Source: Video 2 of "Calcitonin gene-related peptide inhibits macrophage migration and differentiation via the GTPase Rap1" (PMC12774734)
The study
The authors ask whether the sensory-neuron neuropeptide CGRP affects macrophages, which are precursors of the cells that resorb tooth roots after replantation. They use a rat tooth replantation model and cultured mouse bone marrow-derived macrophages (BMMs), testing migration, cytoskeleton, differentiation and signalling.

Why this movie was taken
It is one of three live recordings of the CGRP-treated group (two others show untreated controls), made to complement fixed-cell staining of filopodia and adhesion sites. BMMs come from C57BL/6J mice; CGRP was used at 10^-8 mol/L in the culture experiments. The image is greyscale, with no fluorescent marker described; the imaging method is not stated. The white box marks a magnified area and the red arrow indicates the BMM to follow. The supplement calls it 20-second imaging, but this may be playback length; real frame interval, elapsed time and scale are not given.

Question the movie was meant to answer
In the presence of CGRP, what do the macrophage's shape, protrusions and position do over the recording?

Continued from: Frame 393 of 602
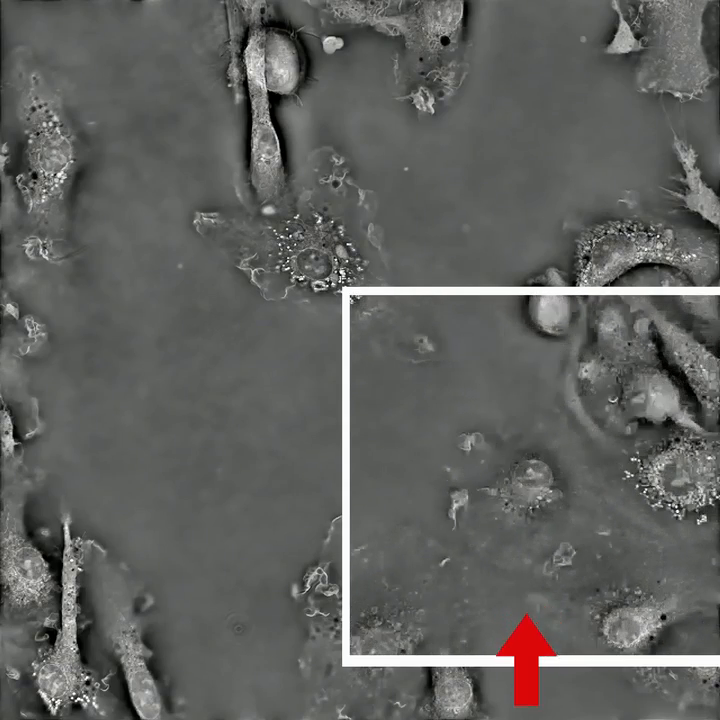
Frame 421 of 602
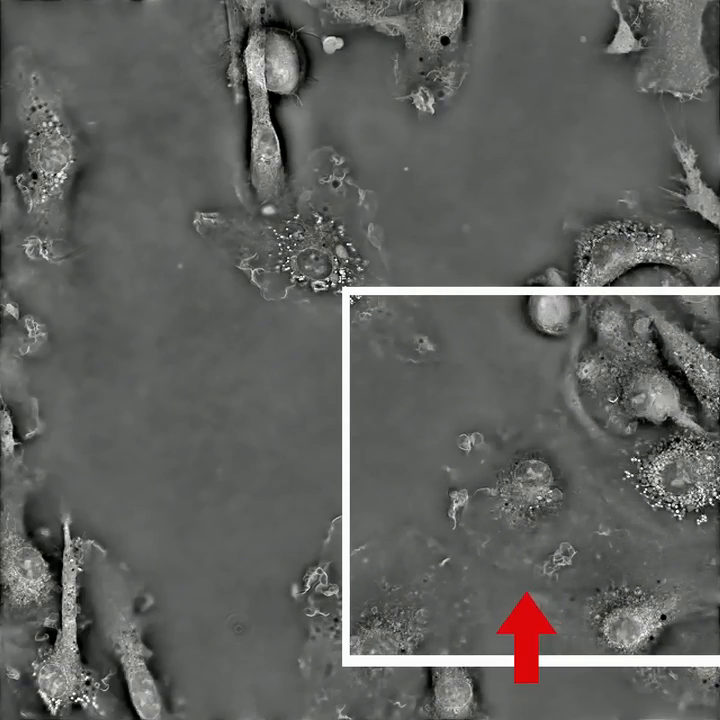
The arrowed macrophage does not visibly change: its nucleus, flank folds and the looped ruffle on the arrow side all stay in place, and its neighbours' granules and vacuoles are equally still. This is most likely another held time point, so it says nothing about protrusion stability or about CGRP.

As the picture sharpens, the macrophage's granules emerge as a wide halo, fanning out on the side toward the arrow and dotted with small dark vacuoles. The cell centre is therefore as spread as before, with no sign of contraction.

The short process now resolves into a thin, curved strand running from the granular body almost to the nearest flank fold. Together with the scattered loops, this suggests the folds sit on one very flat lamella belonging to this cell, although its outer edge is too faint to trace. The strand could be a membrane fold or a tensioned fibre. No single front dominates.

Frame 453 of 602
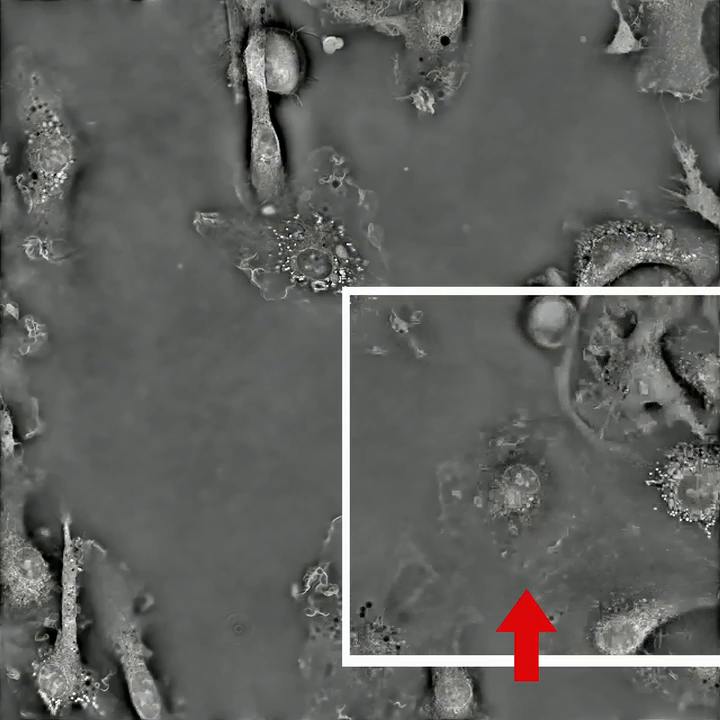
The arrowed macrophage moves its ruffling to another side and then lets it go, still without travelling. In the first of two steps, the flank folds and the strand linking them to the body give way to one curved crest on the side away from the arrow, while the looped ruffle on the arrow side shrinks to an open ring. A faint margin now runs along the open-dish flank, supporting the idea of one very flat lamella. In the second step, the crest breaks into small tufts nearer the nucleus and the ring disappears. Probably local actin assembly raised the crest, then disassembly or retraction flattened it. The nucleus shifts only slightly within its granule halo, about a quarter of its diameter at each step.

The neighbouring sheet keeps its long curved margin through both steps, outlasting the marked cell's ruffles, although the cells within it reshape strongly. The arched neighbour's granule ring shifts farther from the marked cell, continuing its earlier course. Dark vacuoles appear in the cell at the box's lower corner, though their origin was not captured.

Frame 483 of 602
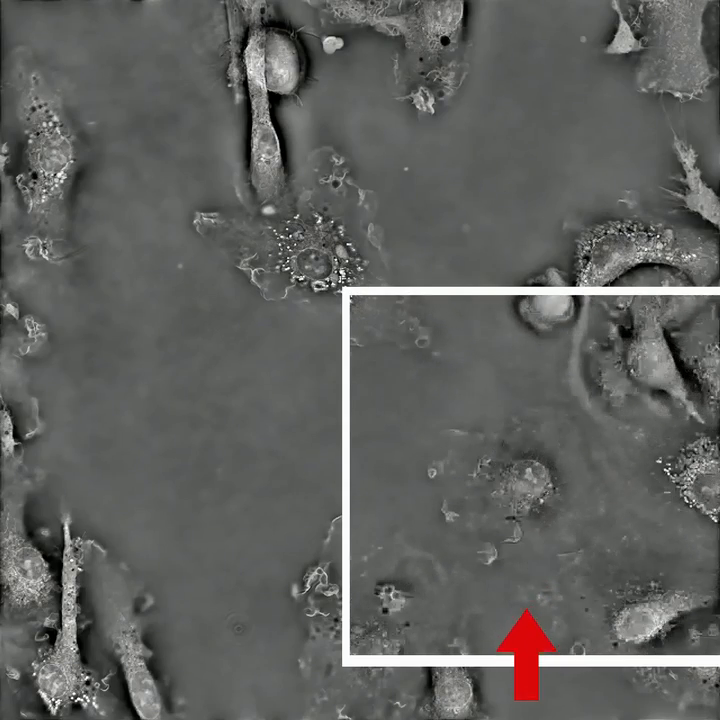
The arrowed macrophage moves its ruffling around the cell once more without travelling. After a held view, a single step removes the tufts on the side away from the arrow and leaves small curled folds toward open dish and on the arrow side, where two are linked by a thin strand. Probably actin is raising short-lived folds at new sites on the same flat lamella as old ones collapse. The nucleus shifts by about a third of its diameter, away from these folds, so they are not leading the body.

Within the neighbouring sheet, a broad, perforated cell body narrows into a spindle with a pointed process, suggesting contraction, while the sheet's long margin fades but partly persists. The arched neighbour's granule ring shifts slightly farther toward the box edge. The lower neighbour becomes a tailed oval that keeps a granular skirt, so it is still partly spread. Near the box's lower corner, a compact ruffle with dark vacuoles appears, consistent with macropinocytosis, though no uptake was captured.

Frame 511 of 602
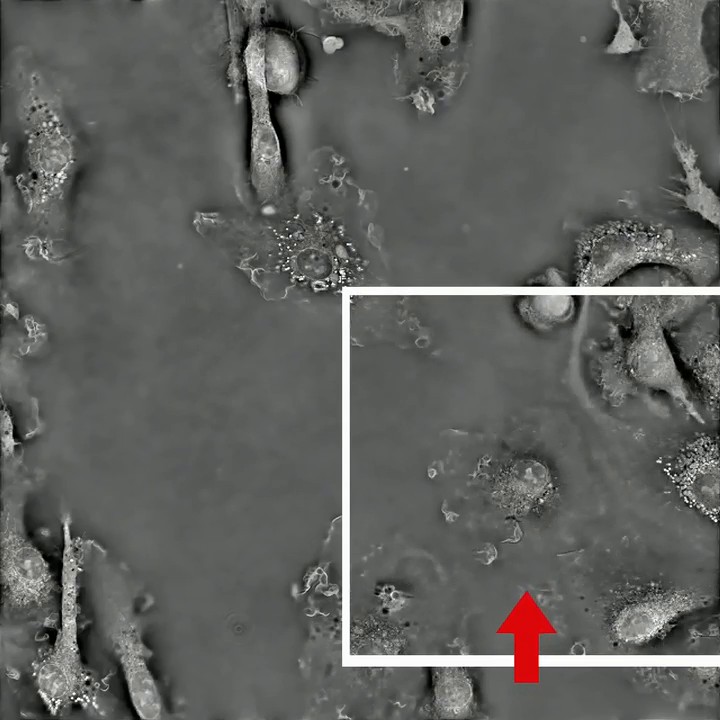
The arrowed macrophage does not visibly change: its nucleus, the curled folds toward open dish and the strand-linked pair on the arrow side all stay in place, while the neighbours' granules, pointed process and vacuoles are equally still. This is most likely another held time point, so it says nothing about fold lifetime or about CGRP.

As the picture sharpens, the macrophage's granules, probably vesicles and other organelles, prove to lie mostly on the same side of the nucleus as the folds. This is the reverse of the early fan stage, when they crowded the opposite side. Granules ahead of the nucleus can accompany forward polarity in crawling cells, but here the nucleus last moved away from the folds, so the arrangement does not establish a direction of travel.

The lower neighbour's granular skirt is now seen to be broad along the side facing the marked cell.

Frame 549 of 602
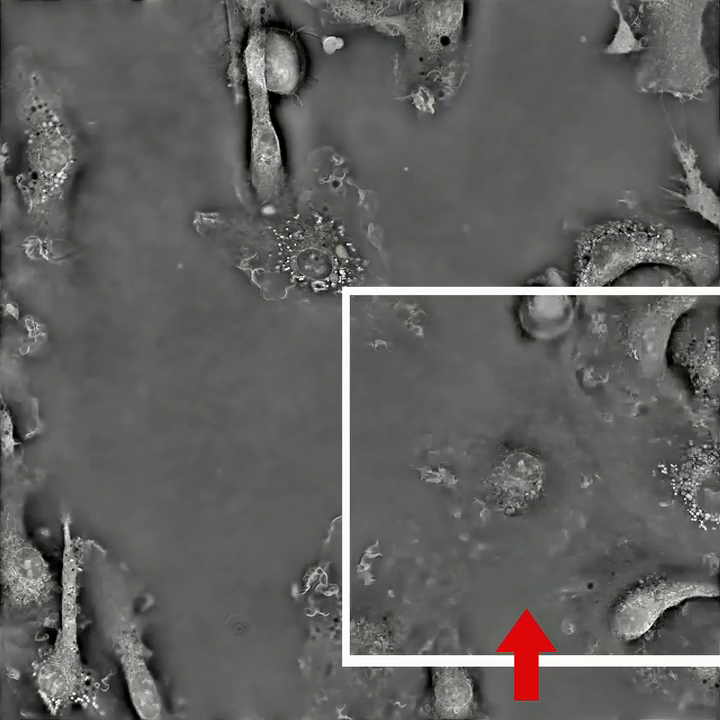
The arrowed macrophage keeps relocating its ruffles around an almost stationary body. In the first of two steps, the strand-linked folds on the arrow side become one open loop near the granular body, and the folds toward open dish become a small ring and a tuft. In the second, the loop gives way to a few much smaller rings against the granular body, and one large crumpled fold stands on the open-dish flank. Local actin assembly and collapse probably drive this turnover. The open loop resembles a macropinocytic cup, but no dark vacuole is seen replacing it, so it may simply have flattened or broken up. The nucleus shifts slightly toward the new fold, too little to establish migration.

The neighbouring sheet loses most of its long margin and then breaks up into scattered ruffles, as its spindle-shaped cell gives up its pointed process, so that front was longer-lived but not fixed. The lower neighbour narrows: its granular skirt shrinks, leaving a blunt, nucleus-bearing end and a smooth, curved tail, probably through retraction and contraction. The vacuole-bearing ruffle near the box's lower corner also disappears, with its fate uncaptured.

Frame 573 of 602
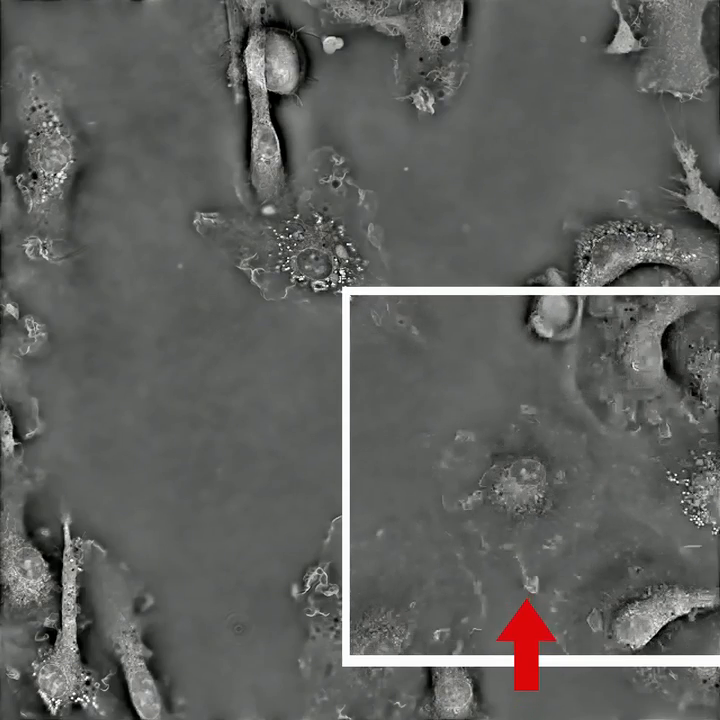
The arrowed macrophage redistributes its ruffles again while its body stays nearly in place. After a held view, a single step replaces the crumpled open-dish fold with a looped fold against the granular body and small tufts farther out, while a thin strand ending in a fold appears on the arrow side. Actin is probably raising new folds across the same flat lamella as older ones collapse. The nucleus shifts only slightly, so no settled front emerges. The loop could be a macropinocytic cup, but closure is not shown.

The neighbouring sheet regains a long, smooth curved margin, with several short folds inside it around a broad cell body, so its front had flattened or retracted only temporarily. The arched neighbour's granule ring moves farther from the marked cell. The lower neighbour's smooth tail becomes broader and more granular, suggesting partial respreading. Without the control, none of this shows a CGRP effect.

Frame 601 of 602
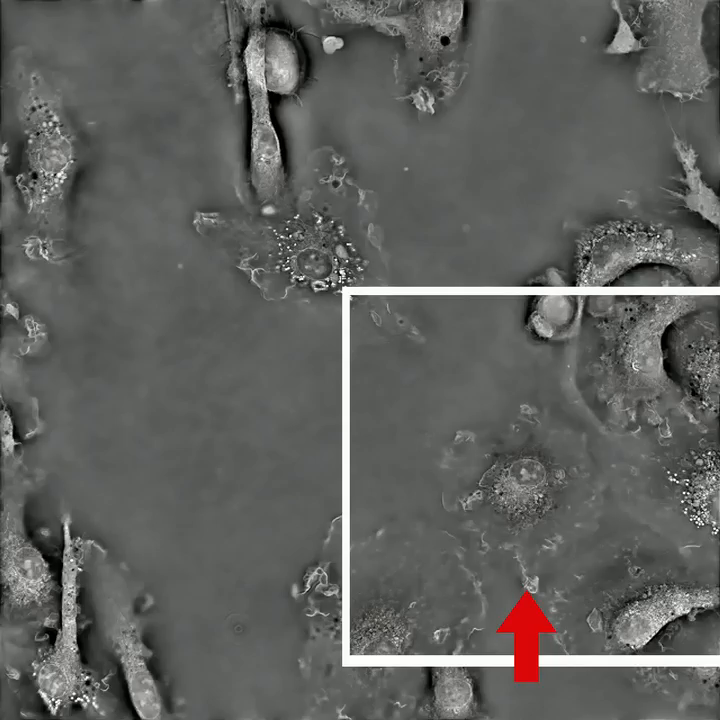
The arrowed macrophage does not visibly change: its nucleus, the looped fold beside it, the outlying tufts and the strand ending in a fold all stay in place, and its neighbours' granules and long sheet margin are equally still. This is most likely another held time point, so it is not evidence of a final arrest.

As the picture sharpens, granules, probably vesicles and other organelles, form a fuller skirt, mostly on the arrow side of the nucleus. Small folds lie on several sides, though some of the fainter ones may belong to neighbours. The cell therefore ends as it began, thinly spread with no dominant front.

Over the recording, it repeatedly built and lost ruffles while its body made only small, partly reversing shifts. That fits actin activity without stable polarity, probably surface sampling and perhaps fluid uptake, which was never captured. Without the untreated controls and a time scale, neither the ruffling nor the limited travel can be credited to CGRP.

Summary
Macrophages push thin lamellae outward by actin assembly, grip the dish through adhesions and contract with actomyosin. To travel, they must keep one front. The marked macrophage rebuilt its edge repeatedly but kept no front. It began thinly spread with several marginal ruffles (frame 1). It then formed a fan (by 93), a smooth arched rim with deep hollows (153) and scattered folds (183). A large crumpled fold at 243 was gone by 273. A long crest toward open dish at 303 was reduced to tufts by 333. From 393 to 601, ruffles kept changing sides over a very flat lamella. The nucleus made small, reversing shifts and ended about a tenth of its diameter from where it began. Neighbours were not all so stationary: the arched cell's body entered the box and moved about four nuclear diameters, mostly in one direction (213 to 511). Actin turnover with unstable polarity probably explains the marked cell. The movie holds each of twenty images for about 30 frames, so real elapsed time and speeds are unknown.

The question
In CGRP, the marked macrophage stays spread but changes outline repeatedly, from ruffled to arched to flat. Its protrusions are mainly broad lamellae and ruffles. The short spikes seen just before frame 153 could be filopodia or retraction fibres. Its position changes little: single steps move the nucleus by at most about half its diameter (213), and it never lies more than about 0.6 of a diameter from its start.

The movie answers the descriptive question fairly clearly for this cell (1, 93, 153, 213, 303, 333, 453, 601), but not the effect of CGRP. In the two companion control recordings, the authors' box has to move by about a quarter of the field or more to follow the marked cell; in all three CGRP recordings it stays fixed, although one marked cell there still moves about two nuclear diameters. That agrees with reported inhibition of macrophage migration by CGRP [PMC13256775], but there are few chosen cells, unknown intervals and a travelling neighbour in this same CGRP field.

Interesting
1. Dark vacuoles come and go near ruffles in the marked cell (55, 273) and neighbours (183, 243). The clearest case is the granular neighbour, where a circular fold (303) is replaced at the same spot by a large vacuole (333). They could be macropinosomes, meaning these cells ruffle to drink rather than travel; macrophages do this without stimulation [PMC4823870], so CGRP need not be the cause. Confidence is moderate, because no closure was captured. Faster imaging with fluorescent dextran, with and without EIPA (a macropinocytosis inhibitor) and CGRP, would test this.

2. The arched neighbour travels while the marked cell ruffles in place, in the same dish (213, 303, 393, 511). CGRP may act unevenly, perhaps through differing receptor level or adhesion, or cells may simply alternate between travelling and sampling. The movement is clear; its cause is uncertain. Tracking every cell in treated and control fields, then staining RAMP1, would help.

3. The marked cell ruffles throughout. In pancreatic cancer cells, raised cAMP quickly stops both ruffling and migration [PMC3898478], so poor travel here does not look like that general arrest. The neighbouring sheet's margin lasts longer and returns (393, 483, 573, 601), so front stability or adhesion may be what differs. This is speculative, since several cells may share the sheet. Actin, paxillin and cAMP reporters in treated and control cells would test it.

